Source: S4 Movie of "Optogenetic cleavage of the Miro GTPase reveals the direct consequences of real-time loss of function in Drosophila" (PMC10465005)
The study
Miro is a mitochondrial protein that links mitochondria to motor proteins. The authors built Split-Miro, a two-part version held together in the dark and separated by blue light, and use it in Drosophila S2R+ cells and in flies to test what Miro does.

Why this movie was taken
It belongs to the mitochondrial transport experiments, in which cells are treated with cytochalasin D to grow thin processes (the caption does not repeat this treatment). Live S2R+ cells, confocal, 25°C. Red: mCherry on the N-terminal half of Split-Miro, imaged first with a 561-nm laser for about 1 min, which does not cleave it. Green: EGFP on the C-terminal half, which carries the mitochondrial anchor, imaged next with a 488-nm laser for about 7 min; this light also cleaves Split-Miro. The colours are shown one after the other, in a single panel. One frame per second; printed clock 0 to 494 s. No scale bar. A companion movie shows uncleavable wild-type Miro.

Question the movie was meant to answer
Does the appearance or behaviour of the mitochondria differ before and during blue light, and if so, how and when?

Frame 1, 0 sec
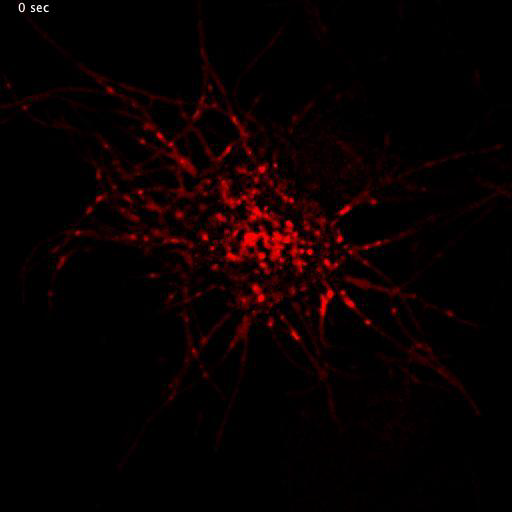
The cell is an S2R+ cell, an insect culture line. Cytochalasin D, by removing actin filaments, lets it extend long, thin processes filled with microtubules. In other work, these microtubules run mostly with plus ends outward, so kinesin-1 carries cargo toward the tips and dynein carries it back. Miro sits in the outer mitochondrial membrane, anchored by its C-terminal tail, and its cytosolic part recruits these motors through adaptors such as Milton. In Split-Miro, the N-terminal half stays on mitochondria only while it is bound to the anchored half. Blue light should release it, testing whether organelles already in motion need intact Miro moment by moment, and whether their shape depends on it too.

The cell is now in its pre-cleavage state. The mCherry-tagged N-terminal half is concentrated on compact spots and short rods, crowded in the cell body and strung out singly along radiating processes, as expected for mitochondria carrying joined Split-Miro. Mitochondria have therefore already been delivered well away from the cell centre. Fainter mCherry fills the processes between them, probably unpaired N-terminal half in the cytosol, though thin or out-of-focus mitochondria could contribute. One frame cannot show which organelles are moving; the coming minute provides that baseline.

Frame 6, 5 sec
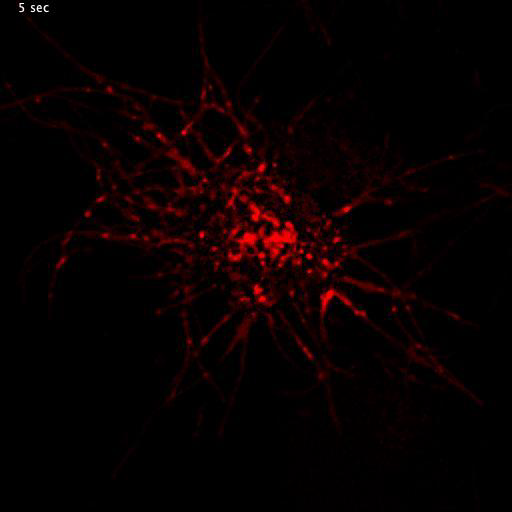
Before cleavage, motors are already moving mitochondria both ways along the processes. On the left side of the cell, one mCherry-marked spot runs steadily toward the cell body along its process, while another near the end of a longer process also moves inward. On the opposite side, a small organelle moves outward and leaves a rod near the process base behind. A rod in a lower process also shifts outward. Other mitochondria barely move beside these runners, so general drift of the cell cannot explain the motion.

These directed displacements over a few seconds fit microtubule motors better than diffusion. If plus ends point outward here, kinesin-1 probably drives the outward runs and dynein the inward ones, while the stationary organelles may be tethered or have opposing motors engaged. In the cell body, mitochondria jostle but are too crowded to follow individually. Joined Split-Miro is therefore compatible with active transport, which sets the baseline for blue light.

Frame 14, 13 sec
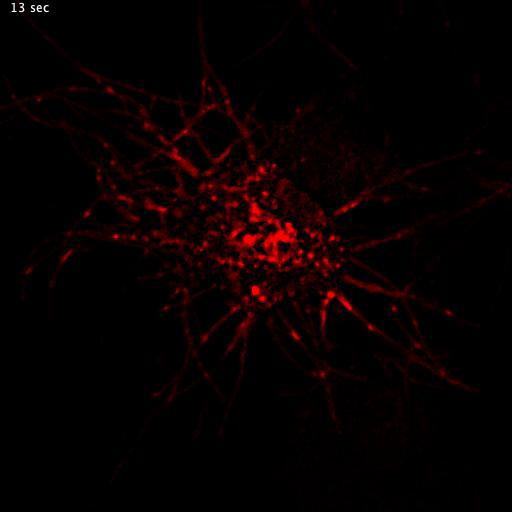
Mitochondria still carrying joined Split-Miro now show that transport can switch direction as well as run. The rod in the lower process that was heading outward continues until about 8 s, then turns and travels back, ending closer to the cell body than it was at 5 s. A reversal within seconds on a single track suggests that outward and inward motors, probably kinesin-1 and dynein, share one organelle and alternate control. A second microtubule of opposite polarity in the same process could also explain it.

Elsewhere, the small organelle that had left the rod at the upper right advances only until about 6 s, slips back slightly and parks, so an outward run can end without a full return trip. The rod in the far left process creeps inward. Another mitochondrion appears in the outermost curved process there, probably arriving by an outward run. Many spots meanwhile barely shift. Cell-body mitochondria rearrange, though some may simply be moving through the focal plane.

The baseline is therefore a mixture of runs, reversals and pauses, so one stopped organelle after blue light would not by itself show loss of Miro.

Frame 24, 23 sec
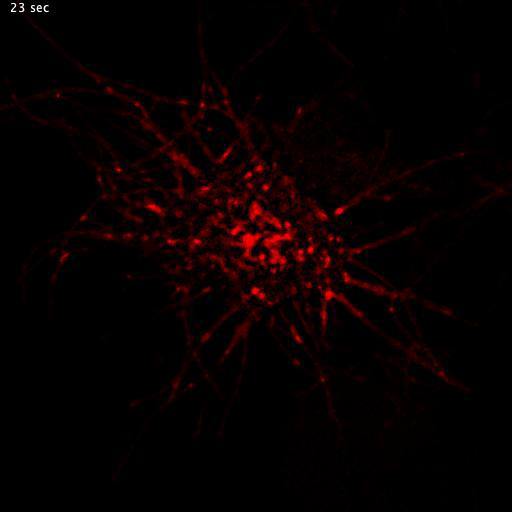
Motors are still carrying mitochondria both ways with Split-Miro joined, as 561-nm imaging should not cleave it. Near the tip of the long upper right process, a spot moves toward the cell body between 13 and 23 s, while the small organelle that parked closer to the base stays where it was. In the far upper left, another mitochondrion moves inward, while one at lower left probably heads farther out along its process. Running and parked mitochondria therefore coexist close together, so whether one moves depends on its own motors and attachments more than on the state of the whole cell.

The mitochondrial signal at the base of two lower right processes starts as a bend with an arm in each. By about 18 s most of the signal is gone from one arm, while the other stays bright. One long mitochondrion may have been pulled around the branch, though two organelles moving separately would look similar.

The rod at the upper right process base also becomes shorter, and another mitochondrion appears just inside the cell edge. Fission is possible, but tilting or an organelle entering focus fits equally well. So shape, like position, varies before blue light.

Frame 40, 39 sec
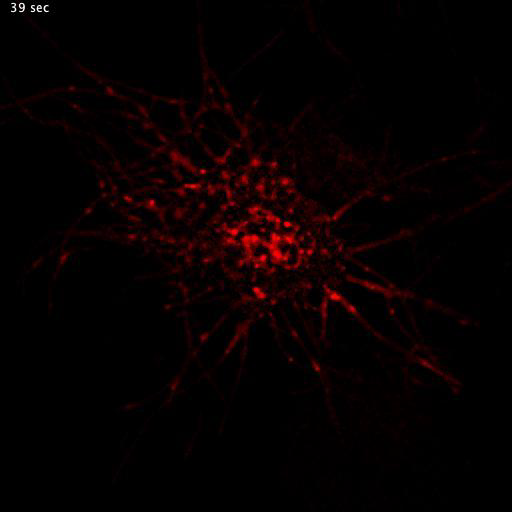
Opposing motors keep moving mitochondria both ways before blue light, and the branch point in the lower right now favours one of the two earlier readings. Mitochondrial signal fills both arms of the bend again at about 26 to 28 s, then drains from the short arm and gathers in the longer one by 39 s. That slide around a continuous bend suits one flexible mitochondrion pulled along curved microtubules, although two organelles remain possible. Farther out on that longer process, more mitochondrial signal now reaches toward the tip. In the outermost left process, a mitochondrion present near the far end at 34 s lies closer to the cell body at 39 s, and one at upper left also creeps inward, probably driven by dynein.

In the crowded cell body, ring-like outlines come and go within seconds. They may be curled mitochondria or neighbours crossing focus, so an occasional ring after blue light would not by itself mark Miro loss.

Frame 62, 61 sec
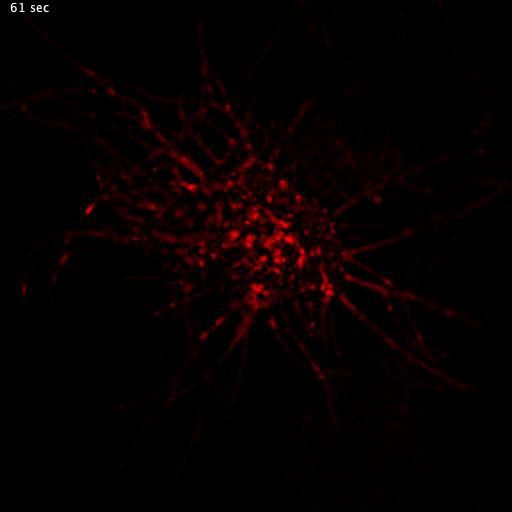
Mitochondria reach the end of the roughly one-minute baseline still moving both ways, with joined Split-Miro in place. In the long lower right process, one runs to the tip by about 43 s and stays there until about 50 s. Mitochondrial signal then lies back toward the cell body by 57 s, suggesting a pause and then a switch, probably from kinesin-1 to dynein. The mitochondrion at the nearby branch leaves the longer arm and, by 61 s, curves into the cell body. Its bent outline again favours a single flexible organelle, though neighbours crossing focus could mimic it. In the outermost left process, a mitochondrion now lies nearer the tip, probably after an outward run.

mCherry remains on compact organelles, so the N-terminal half has not been released on a visible scale. Once imaging switches to EGFP, the marker will follow the membrane anchor, so cleavage will have to be inferred from mitochondrial behaviour rather than seen as lost signal.

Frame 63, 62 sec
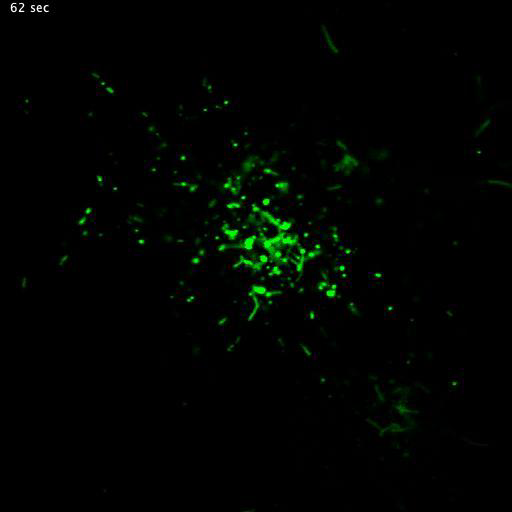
The cell has now entered the cleavage phase: 488-nm light both excites EGFP on the membrane-anchored half and begins to split Split-Miro. In other work this light-sensitive pair separates within seconds, so the N-terminal half is probably starting to leave, but mCherry is no longer shown to confirm it.

The sharper mitochondria are not a one-second response. EGFP stays on the anchored half, so the processes go dark while separate spots and rods remain, many where mCherry marked them, as in the outermost left process. This strengthens the view that the mCherry filling the processes was unanchored N-terminal half in the cytosol; some long streaks I earlier called mitochondrial may have been cytoplasm.

In the cell body, short tubules and swollen pieces are already present, including a thin bent tail below the centre. Some tiny spots could be peroxisomes, which can also carry Miro. Fainter, longer mitochondria at lower right probably belong to a neighbouring cell. This frame should serve as the EGFP shape baseline.

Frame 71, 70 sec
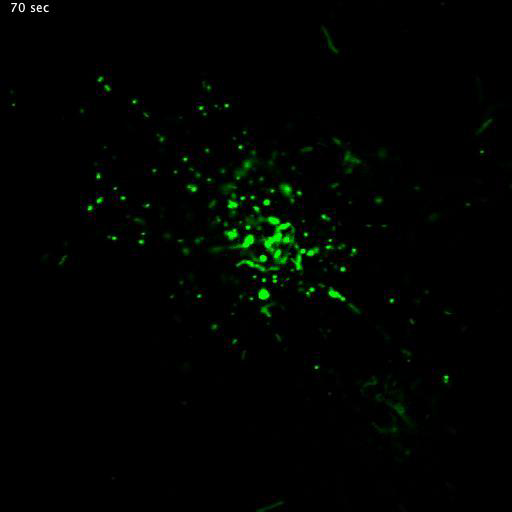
Motors are still moving mitochondria about eight seconds into blue light, so any release of the N-terminal half has not stopped transport on a visible scale. A rod below the cell body runs inward until about 65 s, and a neighbouring pair on the left also shifts toward the cell body, probably driven by dynein. Motors already engaged may keep working briefly, or Split-Miro may not yet be fully cleaved.

Mitochondrial shape changes fast but not steadily. Below the centre, the bent tail draws up into a lumpy cluster by about 65 s. A thin tail reappears at 69 s, then shortens beside a now rounder body by 70 s. Motor tension rising and falling on a flexible tubule could do this, as could tilting through focus.

At lower right, a swollen mitochondrion lies in line with a thin rod at 66 s, then the two look separate. Stretching and fission are possible, but the rod was already nearby at 62 s. Neither event yet shows a lasting effect of cleavage.

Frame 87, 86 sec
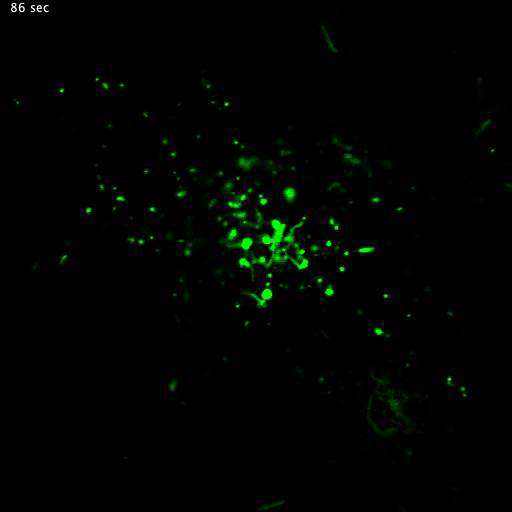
About 24 s into blue light, motors still run mitochondria in both directions, so any loss of the N-terminal half has not switched off transport. On the right of the cell, a rod runs inward from about 75 to 83 s and then pauses. At upper left a spot moves outward from about 81 s. The rod beside the swollen mitochondrion at lower right probably travels outward until about 78 s, looking more compact, then turns back. Its independent travel shows the two are now separate, but does not prove that fission parted them.

Shape is a more suggestive change. Below the centre, the mitochondrion that began this phase as a bent tubule is a smooth sphere from about 71 s and stays one, although it still throws out and loses thin tails. The swollen mitochondrion at lower right rounds up by about 75 s and stays compact. In the cell body, the long tubule at lower left gives way to lumps with thin tails, and its right-hand neighbour gains a rounded end. Rounding within about ten seconds is fast enough to follow loss of the N-terminal half directly, perhaps as motor tension on the membrane relaxes. Early remodelling by other means or focus shifts may contribute.

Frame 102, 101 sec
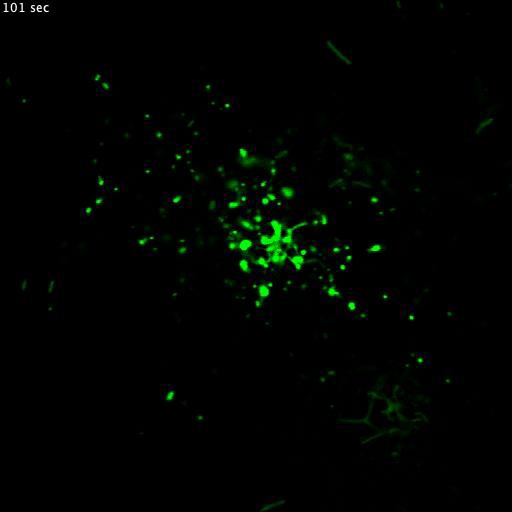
Motors still move mitochondria nearly 40 s into blue light. At lower right, the former rod-shaped partner of the swollen mitochondrion, now compact, runs steadily inward until about 98 s and then pauses close to it, while the swollen one stays in place. Becoming compact therefore did not uncouple the runner from transport, probably by dynein. A small organelle in the lower process also travels inward from about 94 s. If Split-Miro is now cleaved, motors may persist through adaptors bound independently of the N-terminal half, or through remaining Miro.

In the cell body, mitochondria on the left and lower right lose their thin extensions and become more compact, and the long rod to the right shortens by about 96 s. Yet remodelling is not one-way: below the centre, the sphere extends a tail until 94 s that shrinks to a stub by 101 s, while a curved tubule on the right stretches outward between 98 and 101 s.

The faint neighbouring cell's loop opens into branched tubules in the same light, so shortening is not universal, although that cell may carry less Split-Miro.

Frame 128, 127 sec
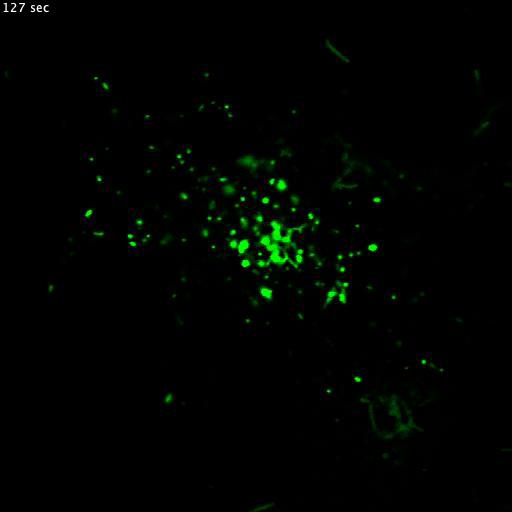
About 65 s into blue light, mitochondria in the processes still run both ways. At lower right, the compact mitochondrion that had paused near the cell body drifts outward after 101 s and dims, probably leaving focus. By about 122 s what is probably the same one is bright again and travelling inward, and by 126 s it lies against the swollen mitochondrion it had parted from, the two forming a two-armed pair. Contact does not prove fusion. On the left, a rod appears to run inward between 123 and 127 s. Near the far end of a lower right process, a small organelle shuttles back and forth. Transport therefore persists, reversals included, although many organelles stay parked.

Elongation has not failed either. The mitochondrion below the centre extends its tail again at 114 to 118 s, then becomes compact by 123 s. A long thin tubule reaches from the centre toward lower right at 114 s, but only shorter pieces lie there by 118 s; retraction, fission or a focus change could explain that. The rod on the right is now rounder, so compact forms still seem favoured.

The neighbouring cell's branched tubules draw back into a loop, weakening my earlier use of their opening as a contrast: its network simply fluctuates.

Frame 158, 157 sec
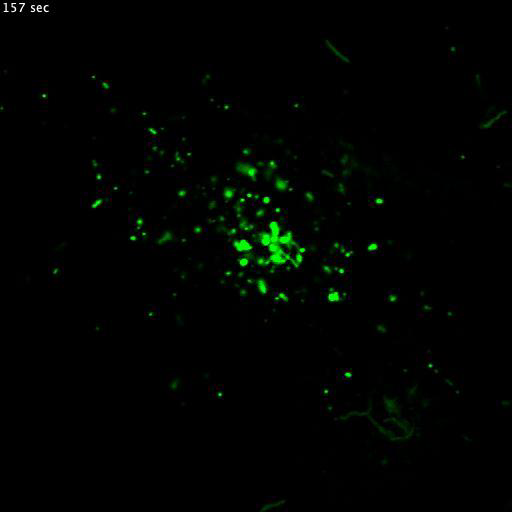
About 95 s into blue light, motors still move mitochondria both ways. In the long lower right process, a small organelle probably runs outward until 137 s, then turns and travels steadily inward through 147 s; the 5 s gaps leave its identity inferred. At far upper left, another enters inward, pauses from about 137 to 152 s, then runs again. So if Split-Miro is cleaved by now, runs, pauses and reversals all outlast it, whether through adaptors that remain bound or residual intact Miro.

Cell-body mitochondria lean further toward compact forms. The two-armed pair at lower right loses its thin tails, regrows one briefly at 142 s, and ends as a single rounded body, through overlap, fusion or one leaving focus. The central cluster's right-hand tubule bends, then is gone by about 147 s, leaving lumps. Yet the mitochondrion below the centre extends its tail again from 142 to 152 s before shortening, so pulling on flexible membranes persists. The faint neighbour's network reopens into long branches, consistent with ordinary fluctuation.

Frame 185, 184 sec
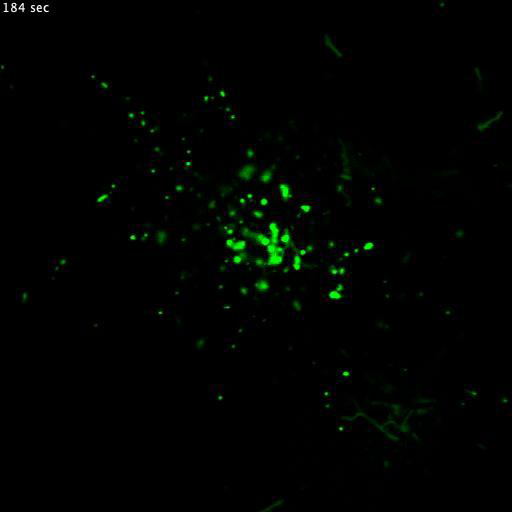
Two minutes into blue light, motors can still pick up a stationary mitochondrion and reverse a moving one, so transport is being started afresh rather than only finishing runs begun before cleavage. At lower left, an organelle stays parked until about 170 s, travels inward by 175 s and slows again. The rod in the left process edges outward, moves farther out by 175 s, then turns back and by 184 s lies closer to the cell body than at 157 s. Small organelles in the upper process and at far lower right also run inward, then slow or stop. Inward runs outnumber outward ones here, but too few can be followed to claim that dynein is now favoured.

The mitochondrion below the centre rounds up by about 166 s and regrows no clear tail, its longest compact spell so far. The central cluster's thin lower right strands largely fade by 184 s, through retraction or defocus, yet a tubule on its left persists from about 170 s. Compaction is therefore progressing unevenly.

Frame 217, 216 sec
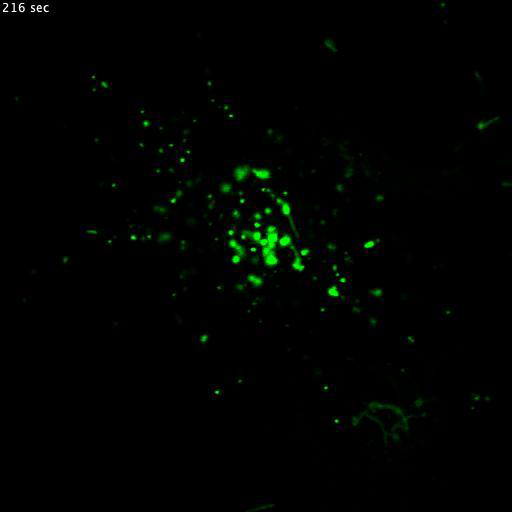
Two and a half minutes into blue light, motors still carry mitochondria over long distances. The rod in the left process runs inward to the edge of the cell body, quickly until about 200 s and then more slowly. In the long lower right process a small organelle, probably one parked near its end, travels inward from about 195 s. An organelle below the cell body appears to leave outward by 205 s, though its identity is inferred.

Mitochondrial compaction is clearly reversible. At the upper right of the cell body, a compact mitochondrion extends and loses a short tail at about 189 s, then by 216 s trails a long, thin tubule from a swollen body. Motors probably draw out such a tube, so enough pulling force remains. Meanwhile the central cluster becomes lumpier.

Two faint rods outside this cell also shorten and gain a thicker end, so light stress, focus or ordinary fluctuation could contribute; uncleavable Miro is the needed control.

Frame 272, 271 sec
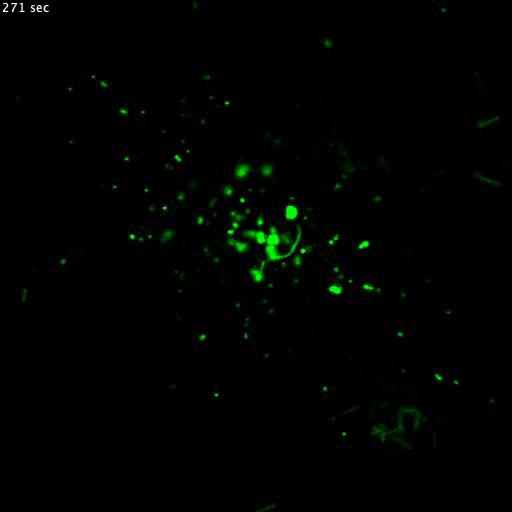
Three and a half minutes into blue light, mitochondria are diverging in shape rather than all collapsing. At the upper right of the cell body, the long tubule shortens by 225 s and its swollen parent is a smooth sphere by 234 s, staying round through 271 s. Meanwhile the central cluster puts out a thin tubule from about 230 s, which lengthens into a curved hook by 253 s and then persists. Motors probably pull it along a bent microtubule, although part of the neighbour's lost tubule may have been transferred to it. The mitochondrion below the centre, compact for over a minute, regains a thin neck toward the cluster by 271 s, so its earlier rounding was not terminal.

Transport is thinning out without stopping. About 11% of five-second track segments outside the cell body now show clear movement, against about 19% during the first minute of blue light, so more organelles stay parked. Motors still start a fresh outward run: in an upper left process, a mitochondrion parked until about 244 s moves outward until 262 s, then stops. Kinesin-1 can therefore probably still be engaged, which weakens any case for inward bias. At far lower left, another probably runs inward by 244 s before pausing.

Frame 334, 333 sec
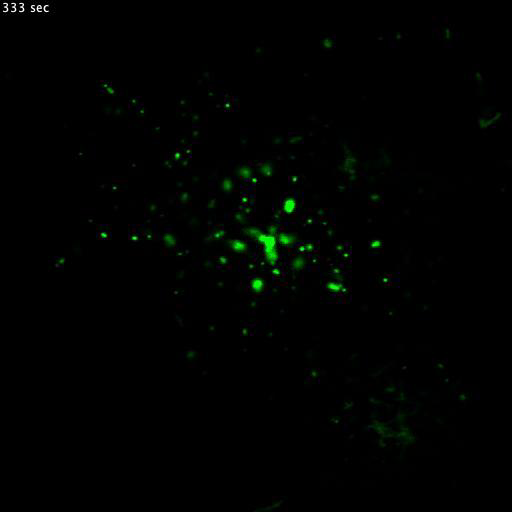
The central mitochondria lose their remaining long extensions, so about four and a half minutes into blue light compact forms dominate again. The hook shortens from its free end while its base stays bright, leaving a stub by 292 s and almost nothing by 312 s. Such progressive shortening favours retraction over simple defocus, probably as motors let go and membrane tension wins; loss of the underlying microtubule is an alternative. The mitochondrion below the centre sheds its neck by 281 s and shifts away from the cluster, then draws out a new thin tail on its far side at 286 to 290 s and loses it by 295 s. The sphere at upper right grows only a brief tail at about 297 s. Pulling on the membrane therefore still begins, but each tubule lasts only seconds.

Transport nevertheless persists. At far lower left, an organelle parked until about 302 s probably runs inward to 333 s, while the right-hand rod creeps outward, trailing a thin tail at 292 s. Another mitochondrion moves in beside the swollen one at lower right, though contact does not prove fusion. General EGFP dimming, probably bleaching, may hide fine tubules and small organelles.

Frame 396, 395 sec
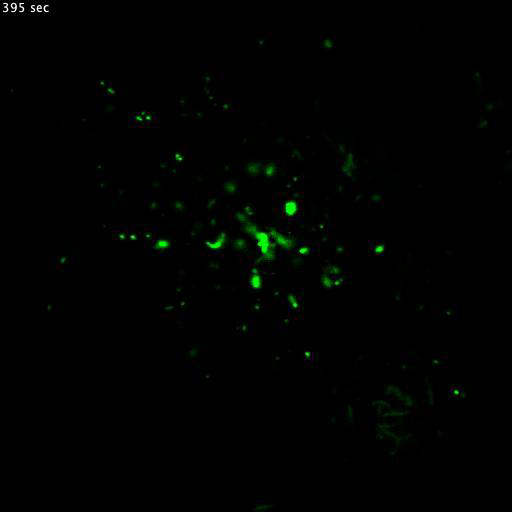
Five and a half minutes into blue light, transport has become sparse, while cell-body mitochondria stay mostly thick and short. Only about 9% of five-second track segments outside the cell body show clear movement, roughly half the share in the first minute of blue light. Parked organelles can still be picked up. At upper left, a small organelle moves outward from about 364 s and joins a parked group by 385 s, probably driven by kinesin-1. A rod below the cell body appears by 343 s, barely moves, then advances inward after 385 s. The outer organelle of a row in the left process also stays nearly still, then steps inward after 385 s. Such long waits before short runs fit motors that engage less often.

The upper right sphere stays round throughout. The central cluster only pushes out broad, short arms, and the mitochondrion below it gains a small nub. By 395 s a crescent forms left of the cluster, and the swollen mitochondrion at lower right opens into a broken ring; bending, clustering or focus could explain either.

The fainter neighbour still shows thin branched tubules, so dimming alone probably does not explain their scarcity here. Its lower EGFP suggests less Split-Miro, but the cells may simply differ.

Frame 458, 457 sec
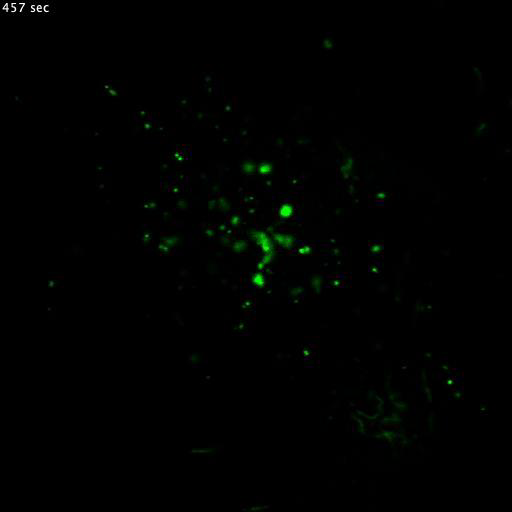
About six and a half minutes into blue light, mitochondria can still be drawn into long tubules, so compaction is favoured but pulling force is not lost. The central cluster sends out a tail by 405 s that passes the round mitochondrion below it, is longest around 436 s, and shrinks to a beaded stub by 447 s. Slow growth followed by quick withdrawal suits motors pulling membrane along a microtubule and then letting go. The upper right sphere stays round, so the response remains uneven.

Transport stays as sparse as in the previous minute, but restarts both ways. In the outermost curved process on the left, an organelle parked until 415 s is met by a dimmer one coming inward. They overlap as a single rod at 417 to 418 s, then separate by 419 s, with the brighter one farther out, where it soon parks, and the dimmer one nearer the cell body. They may simply have passed each other, or fused briefly. Mitochondria in another left process advance toward the cell body by 426 s. At lower right, an organelle shuttles.

The broken ring separates into a fading larger body and small spots, so I was probably wrong to call it one opened mitochondrion; clustered organelles fit better. The crescent left of the cluster straightens and vanishes by 426 s, perhaps out of focus.

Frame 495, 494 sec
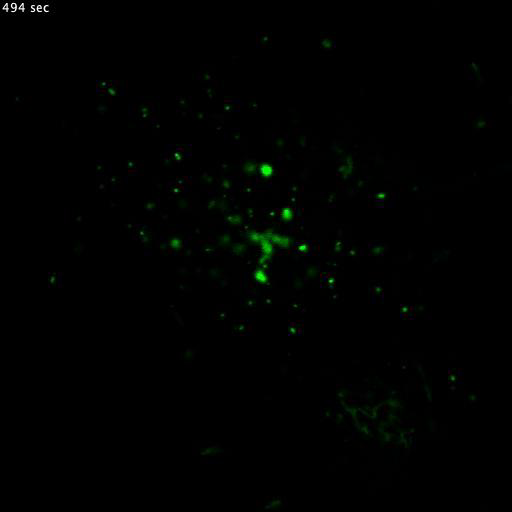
Motors still start runs about seven minutes into blue light, so transport is reduced rather than abolished by the end. The organelle below the cell body stays parked until 488 s, then jumps inward by 494 s. At lower right another moves inward until about 476 s and is probably the one nearer the cell body at 494 s, though its identity is inferred. About 11% of five-second track segments outside the cell body show clear movement here, still well below the 19% of the first minute of blue light.

In the cell body, a streaky group on the left gathers into one rounded mitochondrion by 482 s, and two large mitochondria above the centre stay mostly round. The central cluster keeps a thick, forked form with only a short tail, while the neighbouring cell retains thin branches.

Overall, long tubules have become rarer and more transient under blue light, and fewer mitochondria are moving, although those that run do so about as fast as before. Intact Miro may therefore help both to keep mitochondria drawn out and to get runs started. Remaining adaptors or endogenous Miro probably keep some motors engaged. Comparison with uncleavable Miro must separate this from an effect of the light itself.

